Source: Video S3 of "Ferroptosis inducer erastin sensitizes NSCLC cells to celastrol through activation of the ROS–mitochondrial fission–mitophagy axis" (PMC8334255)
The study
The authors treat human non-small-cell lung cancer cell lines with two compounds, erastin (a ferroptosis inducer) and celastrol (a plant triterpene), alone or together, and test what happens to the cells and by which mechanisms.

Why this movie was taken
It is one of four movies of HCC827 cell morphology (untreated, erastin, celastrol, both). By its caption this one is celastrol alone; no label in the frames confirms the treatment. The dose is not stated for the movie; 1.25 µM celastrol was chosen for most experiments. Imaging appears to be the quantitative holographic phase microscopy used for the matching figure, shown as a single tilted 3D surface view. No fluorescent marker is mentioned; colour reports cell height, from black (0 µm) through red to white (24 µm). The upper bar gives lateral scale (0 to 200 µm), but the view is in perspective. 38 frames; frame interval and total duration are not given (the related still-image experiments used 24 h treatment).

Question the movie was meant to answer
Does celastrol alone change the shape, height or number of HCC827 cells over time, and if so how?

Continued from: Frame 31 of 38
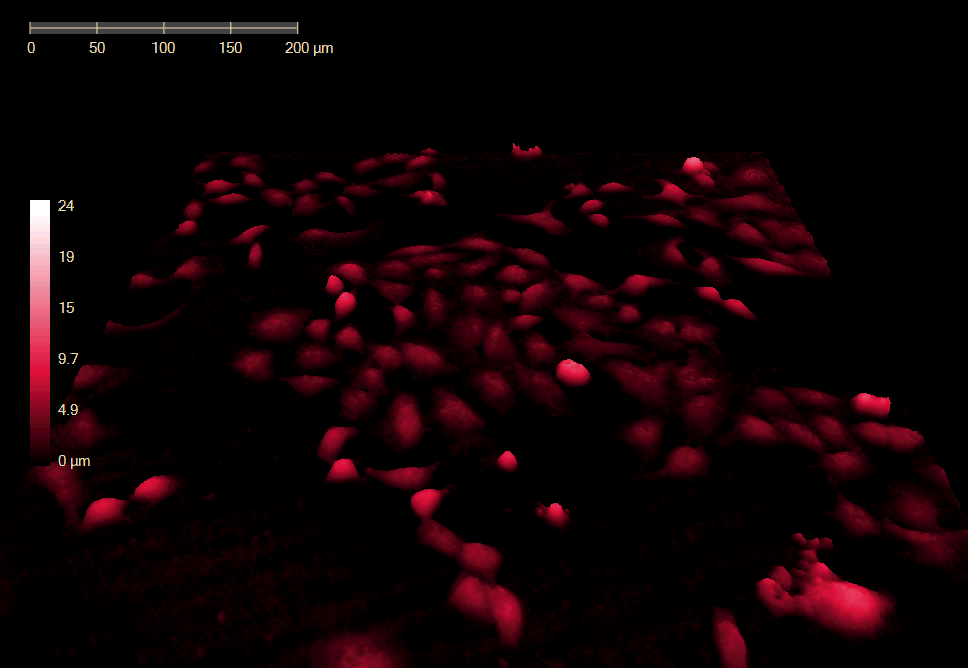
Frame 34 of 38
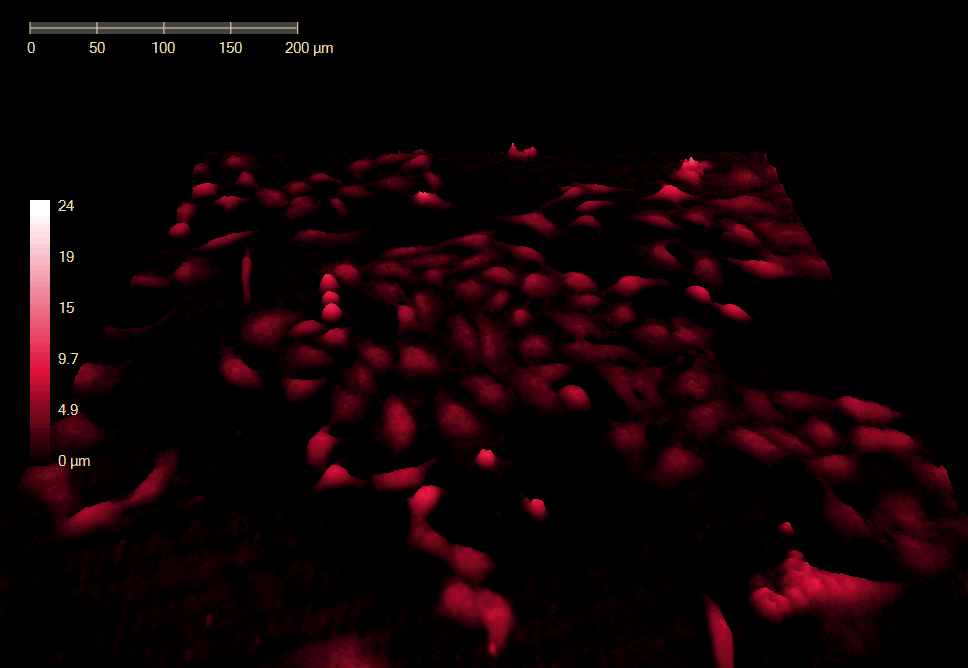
The split in fates persists: rounding cells still divide and readhere, while the dying ones become smaller remnants. The tall oval cell at the island's lower right edge becomes two touching spheres within one frame. One daughter then flattens at once while the other stays compact for two more frames, so sisters can readhere at different speeds. The tall body at the far right edge resolves into a pair and flattens quickly, and a compact cell on the island's left divides one frame later. The left foreground daughters also stretch out, so spindle, cleavage furrow and adhesion rebuilding all still work.

The two cells below the island remain small and round without respreading, and the blebs around one shrink, supporting death. In the foreground, the dying cells' stack of lobes collapses to leave a separate round fragment. The large cell beside them broadens into one tapered mass with no clear boundary between daughters, which makes failed cytokinesis somewhat likelier, though overlap could hide a second cell.

The tall cell at the back right, rounded for about thirteen frames without dividing, loses its smooth outline in one step and stays jagged. Blebbing or fragmentation after a prolonged rounding fits, though a phase error could add to its sharp points. Celastrol's part in these few deaths remains unproven.

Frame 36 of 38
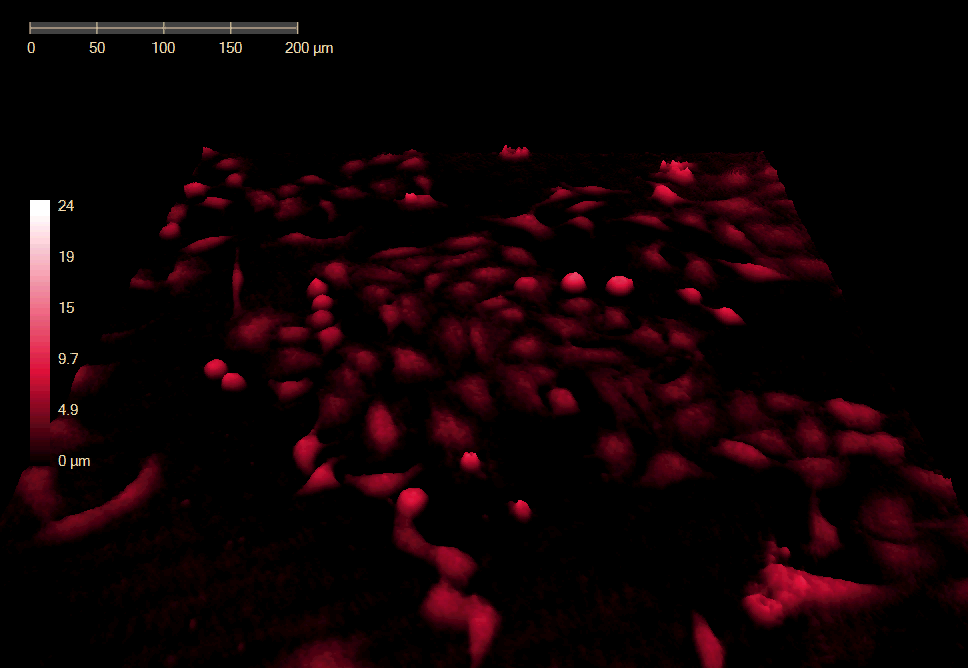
The cells are still dividing late in the movie, and one passes through the whole sequence here. A spread cell just left of the island becomes a smooth sphere in one frame and two equal touching daughters in the next, so cortical rounding, chromosome separation and cytokinesis are about as fast as in the earliest divisions. That argues against a general mitotic delay building up under celastrol. On the island's right side, two separate spread cells become spheres in the same final frame. They are probably entering mitosis but have no daughters yet. They have been separate cells for most of the movie, so chance could explain the shared timing.

The two cells below the island stay small, round and undivided, as expected of dead or dying cells. The large foreground cell stays attached, drawn out into a taper beside the dying cells' lobes and fragments, and still shows no boundary between daughters. The cell at the back right stays jagged and sinks below its earlier rounded height, which favours fragmentation and death over a phase error alone, although small crowns on other compact cells show that such errors occur. Deaths remain few and local.

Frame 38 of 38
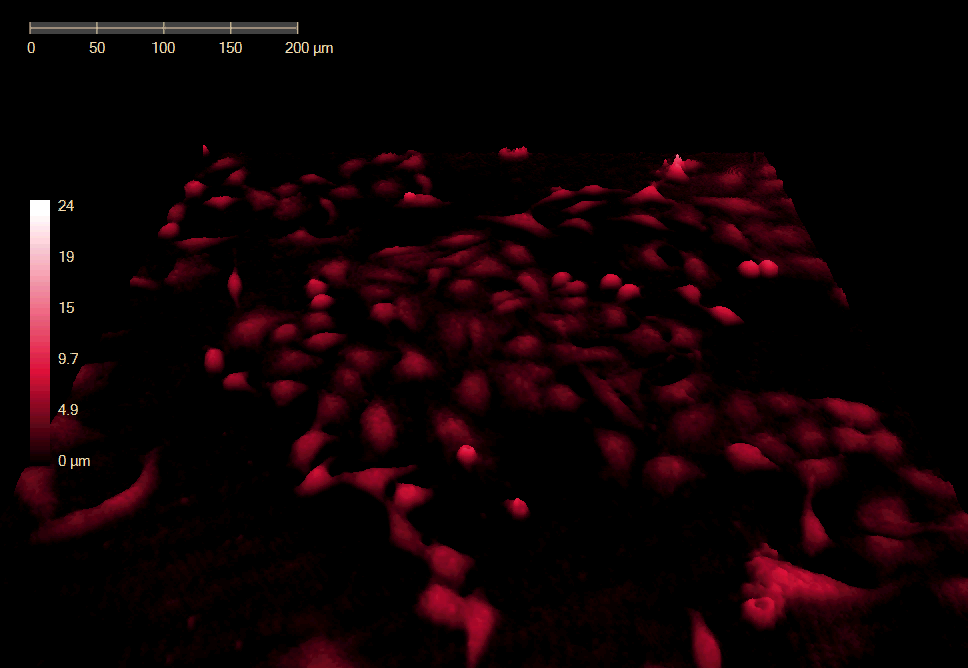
The cells are still dividing as the movie ends. Both spheres on the island's right side become touching daughter pairs in the same frame and then begin to separate, so both were mitotic. A spread cell beyond them rounds up and then splits into two equal daughters, one frame per step. The newborn pair left of the island separates; one daughter flattens and tapers while the other stays tall, so readhesion can differ between sisters. The compact cell heading the chain below the island lowers and draws out one side while staying joined to its neighbour, as a live attached cell would.

The two small cells nearby never respread or divide, the back-right cell stays jagged, and the large foreground cell remains tapered beside the fragments, with no visible daughter boundary.

Overall, HCC827 cells in this movie become more numerous and crowded, rising from roughly 90 in view early on to about 145, while a few die locally. Celastrol alone therefore causes no general rounding, detachment or mitotic block here. A modest slowing of growth or rise in death would need comparison with the untreated movie.

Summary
HCC827 cells are anchored by integrin adhesions and kept low by their actin cortex. To divide, they release adhesions and contract into spheres, then split and respread. In this movie most cells were spread at frame 1, and the cycle kept turning until the end. Round cells became paired daughters by frame 4, around the island in frames 5-7, and still in frames 35-38. Rounding and splitting often took one or two frames, early and late; real times are unknown because the frame interval is not given. The central island became more crowded.

A few cells failed. A large foreground cell stayed tall from about frame 5 without dividing, became lobed by frame 18 and ragged by frame 23. A cell at the back right stayed round in about frames 19-31, then turned jagged. The foreground cell's neighbour broke into lobes at frame 26. Two sisters below the island shrank or blebbed in frames 27-31 and never respread. A large sphere in the foreground showed two lobes for one frame, then respread as one tapered mass, possibly after failed cytokinesis.

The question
Mostly answered for shape. If this is celastrol alone, as captioned, it did not cause general rounding or detachment. Cells rounded one at a time and mostly reversibly, as in the untreated and erastin movies. The combined-treatment movie looks quite different: most cells retract into tall, round bodies by about frame 10 and number barely rises.

Cell number rose here from roughly 90 to 145 (about 1.6-fold), against roughly 75 to 165 (about 2.2-fold) in the untreated movie over a similar number of frames. Slower growth is therefore possible but unproven: these are automated counts of one field each, crowded cells are undercounted, and the frame intervals may differ. The untreated movie also contains at least one blebbing death, so the deaths here cannot be assigned to celastrol. Replicates, known timing and dose, and death counts would settle both. Perspective, background noise and phase errors limit average-height comparisons.

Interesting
First, an outsized cell rounded and made two similar, large daughters (frames 16-20). It may be polyploid yet able to divide with a bipolar spindle. The division is clear; polyploidy is a guess. DNA staining with centrosome and spindle imaging would test it.

Second, two failing cells stayed tall for about thirteen frames before breaking up (frames 5-18 and 19-32), while neighbours usually divided within a few. Death after a stalled mitosis, or loss of adhesion before death, could explain this. Confidence is moderate for death, low for mitotic arrest. A chromosome label with caspase and membrane-integrity reporters would separate these, and would also test whether the two-lobed sphere (frame 29) failed cytokinesis.

Third, two sisters died close together (frames 27-31). Sister death times are correlated in cisplatin-treated colon cancer cells [PMC6299096], so a shared inherited state is plausible, but one pair could be chance or local stress. The neighbours that divided together in frame 37 do not add support, since they had been separate cells for most of the movie. Tracking many sister pairs against unrelated neighbours, with and without celastrol, would test it.

